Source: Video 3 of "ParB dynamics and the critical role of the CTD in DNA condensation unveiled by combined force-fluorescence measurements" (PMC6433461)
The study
The authors combine lateral magnetic tweezers with TIRF microscopy to watch purified Bacillus subtilis ParB on single DNA molecules in a flow cell while controlling the pulling force. No cells are filmed.

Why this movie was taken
It belongs to the basic description of how ParB behaves on DNA held at a force that does not allow condensation (about 1 pN). A single DNA of about 24 kbp without the specific parS site is anchored to the coverslip at one end and to a 1 µm magnetic bead at the other. It was coated with 250 nM ParB labelled with Alexa Fluor 488 (green); the DNA itself is not dyed. Buffer without protein is then flowed at 250 µl/min. Beads can also appear green, because extra DNA molecules on them bind labelled ParB. Single panel, 488 nm excitation; the reaction buffer for this set contained 4 mM Mg2+. The printed clock runs from 0:0 to 1:39 (apparently min:s); playback is 5X accelerated. No scale bar is given.

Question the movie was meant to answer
What happens to the green signal along the DNA over time while protein-free buffer is flowed?

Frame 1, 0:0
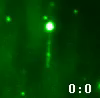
ParB here coats a single 24 kbp DNA pulled nearly straight between its coverslip anchor and a magnetic bead. ParB is a dimeric chromosome-segregation protein. In *Bacillus* it loads at parS and gathers the surrounding DNA into a large partition complex. From other work, it also binds DNA without sequence preference, largely through its C-terminal domain, and ParB–ParB contacts can bridge distant segments and condense DNA. This molecule lacks parS, so only non-specific binding is in play, and about 1 pN of tension should keep bridges from closing loops.

The undyed DNA is visible only through its Alexa 488-ParB, which forms an almost continuous line, so protein occupies much of the molecule. The line is straight and extended, consistent with a coated but uncondensed state. A brighter spot partway along may be a local ParB cluster, and a weaker one lies nearer the bead. The line dims toward the very bright bead, probably because that end sits higher in the evanescent field, so this need not mean less ParB there. The bead itself probably carries extra ParB-coated DNA.

Protein-free buffer removes the supply for rebinding, so the wash tests how long bound ParB stays on. Loss of signal would suggest dissociation, though bleaching must also be considered.

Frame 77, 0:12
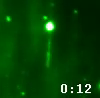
ParB still coats the DNA after 12 s, and the molecule stays straight with an unchanged bead-to-anchor distance, so the tension is still holding it uncondensed. The fluorescence along the line has not clearly fallen. That could mean that ParB leaves slowly, but the diffuse background is also much as before. If part of that haze is free labelled ParB, the wash has probably not yet cleared the channel and departing dimers could still be replaced, so this interval alone gives no off-rate.

The one possible change is in the brighter patch partway along the DNA: it stays compact through about 0:8, then looks less distinct and more drawn out by 0:12, while the coat around it remains. A small ParB cluster may be loosening, with dimers leaving or spreading along the DNA, but thermal motion of the tether or bleaching of a few dyes could look the same. Bleaching of the whole coat is evidently modest so far, or is offset by exchange.

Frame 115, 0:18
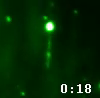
The wash is now clearing free ParB from around the tether: the diffuse haze holds until about 0:13 and has fallen by about a third by 0:18. Bleaching explains this poorly, because flow keeps replacing dissolved molecules and spots stuck to the surface remain visible. As the free pool shrinks, fewer departing dimers can be replaced. In bulk assays, binding to DNA without parS is cooperative and rises steeply around 250 nM (PMC4333373), so from the 250 nM used here even this drop should tip the coat toward net loss.

ParB still coats the DNA from anchor to near the bead. The line looks fainter, but most of that is the lost haze beneath it; above the haze it keeps about nine tenths of its starting signal. The coat thus lags behind the fall in free protein, and the unchanged tether length gives no sign of condensation.

The brighter patch is compact again from about 0:14 at the same place, so its blurring at 0:12 was not the whole cluster coming apart. It stays about a quarter dimmer than before 0:8, though, so part of its ParB, or of its active dyes, was probably lost then.

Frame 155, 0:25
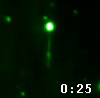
ParB is now coming off the DNA, and the dimers that leave are replaced less and less. The haze is down to about a quarter of its starting level by 0:25, so some free ParB remains. In bulk assays almost no non-specific binding was seen below about 100 nM (PMC4333373). If the haze tracks concentration, the free pool has probably passed that point, yet the coat keeps about three quarters of its signal and still runs unbroken from the anchor toward the bead. Bound ParB therefore outlasts its supply by at least several seconds.

The fading is spread along the molecule but is uneven: the bead half keeps about four fifths of its starting signal, the anchor half about three fifths. No sharp bare front appears, which fits dimers detaching at many places. The DNA tilts upward from its anchor in this geometry (PMC5831119), so stronger excitation near the glass could bleach the anchor half faster. Most spots on the glass have lost less than that half, however, which favours some real unbinding there.

The brighter patch stays in place and loses less than the coat beside it toward the anchor, so its ParB may be denser or held longer. The tether length is unchanged, so losing this protein neither releases hidden slack nor condenses the DNA.

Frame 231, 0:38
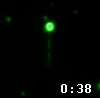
ParB keeps leaving the DNA, and it leaves the anchor half faster. By 0:38 the bead half still has about half its starting signal, the anchor half only about a fifth, and the coat is a faint line with a dim gap between the bead-side half and the former bright patch. The two halves were about equally bright at the start, so this gradient has developed during the wash. The change is graded from bead to anchor, with no sharp bare front. The last haze of free protein falls below a tenth of its start by about 0:31 and is nearly gone by 0:36, so rebinding from solution should now be small.

The cause of the gradient is not settled. The anchor end lies closest to the glass, where stronger excitation could bleach dyes faster, yet the spots on the glass keep about half their signal, as the bead half does. That points to more net unbinding near the anchor, or to dimers released there rebinding farther along; the movie does not show which.

The brighter patch falls to about a quarter, mostly between 0:25 and 0:33, and is now no brighter than the bead half. That weakens the idea that its ParB is held longer; it probably just started denser. The bead has not shifted: 1 pN holds the DNA extended whether it is heavily or sparsely coated.

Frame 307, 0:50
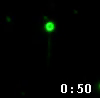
ParB continues to leave the DNA, so only a faint trace remains by 0:50, about a fifth of the starting signal. The trace is graded: the bead half keeps about a third of its signal and the anchor half less than a tenth, so the faster loss near the anchor has continued. Most of this interval's loss comes before about 0:43, and the remaining thread then fades more slowly. Fewer bound dimers means fewer departures per second, so a slowing is expected even at a constant off-rate; a longer-lived bound fraction is possible but not needed to explain it.

The gap at 0:38 has blurred into the line by about 0:42-0:44, so it was probably uneven signal near the detection limit, not a lasting bare stretch. The former bright patch now barely stands out, supporting denser loading over tighter binding.

The spots on the glass fade too, one almost to nothing. They may hold ParB that can leave, as well as dyes that bleach, so they do not measure bleaching alone. The anchor half is the part that still loses clearly more than most of them. The bead stays at the same distance, so the tether shows no sign of breaking or condensing.

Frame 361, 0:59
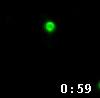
The ParB signal on the DNA drops close to the limit of what the movie can show, but this step cannot be read as release alone. After several seconds of slow fading, the thin coat loses about half its remaining brightness between 0:50 and 0:53, and by 0:59 only a trace survives next to the bead. The spots stuck to the glass, bright and dim alike, collapse over the same seconds, while the bead barely changes. Unbinding or bleaching should not hit separate objects in step like this, so the darkest part of the picture has probably been cut off, by compression for example. ParB is probably still leaving underneath, but how much remains cannot be judged, and a longer-lived fraction is neither supported nor excluded.

The anchor side disappears first, as expected from its lead in losing signal. The bead's glow may help the last trace.

The bead keeps its position, as expected if the now nearly invisible DNA is intact and still stretched. The bead's ParB stays bright, probably because its many DNAs carry more of it and let departing dimers rebind nearby; weaker excitation higher up may also spare its dyes, and its brightest part has only just come down from the display's ceiling, so earlier losses there were hidden.

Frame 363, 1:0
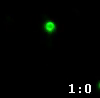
The ParB–DNA system does not visibly change over this one second. The DNA remains almost bare of detectable ParB, with the same very faint trace next to the bead. With dimers lost over tens of seconds, one second should remove only a small share of what is left, so this stability says nothing about whether the last ParB is held more tightly. The trace may also be partly the bead's own glow.

No signal returns along the DNA, consistent with too little free ParB left to reload it, though bleached dyes would also stay dark. The bead keeps its brightness and position. ParB on its extra DNAs is therefore still detectable, and the tether is evidently still intact and extended at about 1 pN, with no sign that losing the coat changes its length.

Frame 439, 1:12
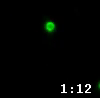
The residual ParB on the stretched DNA drops out of what the movie can show. The faint trace running from the bead toward the anchor weakens through 1:4, is almost lost by about 1:6, and by 1:12 only a short glow hugs the bead. This is not good evidence that the last dimers have left: the weak spots on the glass drop out too, while the bead dims by only about a tenth, so the dimmest signals are probably not being recorded faithfully. Nothing brightens along the molecule, so reloading is not evident, though a few dimers, or dimers with bleached dyes, would go unseen.

The bead's halo shrinks as it dims, so its ParB is probably leaving too, more slowly because its crowded DNAs allow rebinding; bleaching would look similar. A neighbouring bead at the edge stays visible as well, which fits retention on beads generally.

The bead holds its position, as expected for an intact tether at 1 pN, although a bead stuck to the glass would also stay put.

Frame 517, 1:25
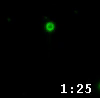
A small amount of ParB still sits on the bead-side part of the stretched DNA. At about 1:14 a barely visible thread again runs from the bead toward the anchor, at a few per cent of the starting coat signal, and it persists to 1:25, fading somewhat. Reloading is very unlikely: glass-bound spots reappear within the same second and no haze of free protein returns, so compression probably hid the dimmest signals over the previous twenty seconds. The apparent vanishing of those spots therefore said nothing about bleaching.

The thread is too faint to tell slow final dissociation from a small longer-lived fraction, so that possibility stays open, although nearly all the original coat signal has gone.

The bead dims slowly and looks more clearly like a ring, consistent with its remaining ParB lying on DNA around its surface. The neighbouring bead fades too, through unbinding, bleaching or both. The thread still points straight from a stationary bead, which supports an intact, extended tether over a stuck bead with broken DNA.

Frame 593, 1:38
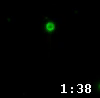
ParB on the stretched DNA has reached an almost empty end state, with little change over these 13 s. A barely visible thread still runs from the bead toward the anchor, perhaps fainter by 1:38, but too close to the detection limit to separate the last slow departures from a small longer-lived fraction. Nothing reloads the DNA, as expected with no protein in the buffer.

The bead's ring of ParB holds nearly steady, as do the weak glass-bound spots. Retention on the bead fits rebinding among its crowded DNAs, though weaker excitation away from the glass could also preserve its dyes.

Over the whole wash, about four fifths of the coat's signal is lost by 0:50, with the loss starting as free ParB clears. This supports reversible non-specific binding lasting tens of seconds, in line with the tens of seconds reported for ParB to reach binding equilibrium (PMC8299390). The apparent rate is not a molecular off-rate: bleaching makes unbinding look faster, while rebinding to nearby DNA and the slow clearing of free ParB over the first half minute make it look slower. Imaging with the laser mostly shuttered would remove the bleaching part. The bead never shifts visibly, so at about 1 pN losing the coat leaves the DNA's extension unchanged.

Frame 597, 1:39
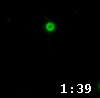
The ParB–DNA system does not visibly change over this last second. The barely visible thread of residual ParB still runs from the bead toward the anchor, and the bead keeps its ring of ParB and its position. No signal returns to the DNA, consistent with there being no free protein to reload it. One second is too short to tell whether the last ParB is still leaving or is held longer.

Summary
ParB dimers bind DNA without needing parS, and free protein in solution replaces those that leave. At 0:0 they coat most of a single DNA held straight by about 1 pN, a tension that does not let ParB–ParB bridges condense it here. Protein-free flow removes the replacement supply: the haze of free ParB begins to fall around 0:13, is halved by about 0:20, is a quarter of its start at 0:25 and under a tenth at 0:31. The coat lags behind, keeping about nine tenths of its signal at 0:18, three quarters at 0:25, a third at 0:38 and a fifth at 0:50. It thins everywhere, but about twice as fast in the anchor half as in the bead half. Around 0:53 the thread and the glass-bound spots drop together, and both return within a second at 1:14, so compression probably hid the dimmest signals in between. The remnant is then only 2–3% of the starting coat. The bead keeps a ring of ParB, probably on its extra DNA, and stays at the same distance from the anchor. The coat is therefore largely reversible, and its loss leaves the DNA's extension visibly unchanged.

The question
The ParB signal along the DNA fades progressively, by about four fifths within 50 s, during protein-free flow, with no visible condensation, breakage or reloading. The movie answers this clearly: 0:0 shows the full coat, 0:25 a thinner but continuous one, 0:50 a faint thread and 1:39 a barely visible remnant.

It answers the cause only partly. Fading follows clearance of free ParB, which supports unbinding. Companion movies of the same paper agree: with ParB kept in the buffer a coat stays nearly constant for about a minute, and when protein flow is switched off and on again the coat disappears and returns. Glass-bound spots also dim, but in the switching movie a glass spot vanishes and recovers with the protein, so such spots can lose ParB and do not measure bleaching alone. Bleaching therefore contributes an unknown share. With slow clearance and rebinding also affecting the timing, the movie gives no molecular off-rate, nor does it show whether the remnant is a longer-lived fraction.

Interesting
1. The anchor half empties faster. Between about 0:22 and 0:36 its signal decays over roughly 14 s and the bead half's over roughly 27 s, although both began about equally bright. Faster bleaching near the glass is one explanation, but glass spots fade no faster than the bead half; rebinding of released dimers farther along the DNA is another. Confidence is high in the gradient, low in the cause. Shuttered imaging, and the same wash with the flow direction reversed, would separate them.

2. ParB outlasts the DNA coat on both beads. Dimers leaving crowded bead DNA may rebind next door, as could happen in a dense partition complex. Confidence is moderate in the retention, low in the cause: the bead's core is saturated for much of the first minute, it may be less strongly excited, and part of the late ring could be the bead's own light, since a bead is faintly visible before ParB arrives in a companion movie. Competitor DNA in the wash should speed loss if rebinding matters.

3. A denser ParB patch stays at one place. It loses about a quarter of its brightness between 0:8 and 0:12, before the haze falls, then most of the rest between 0:25 and 0:33, and blends into the coat by about 0:42. It could mark preferred sequence or a small ParB cluster; an attachment to the glass is also possible. Confidence is low from one molecule. Mapping patches on many DNAs, then reversing their orientation, would show whether they follow sequence.

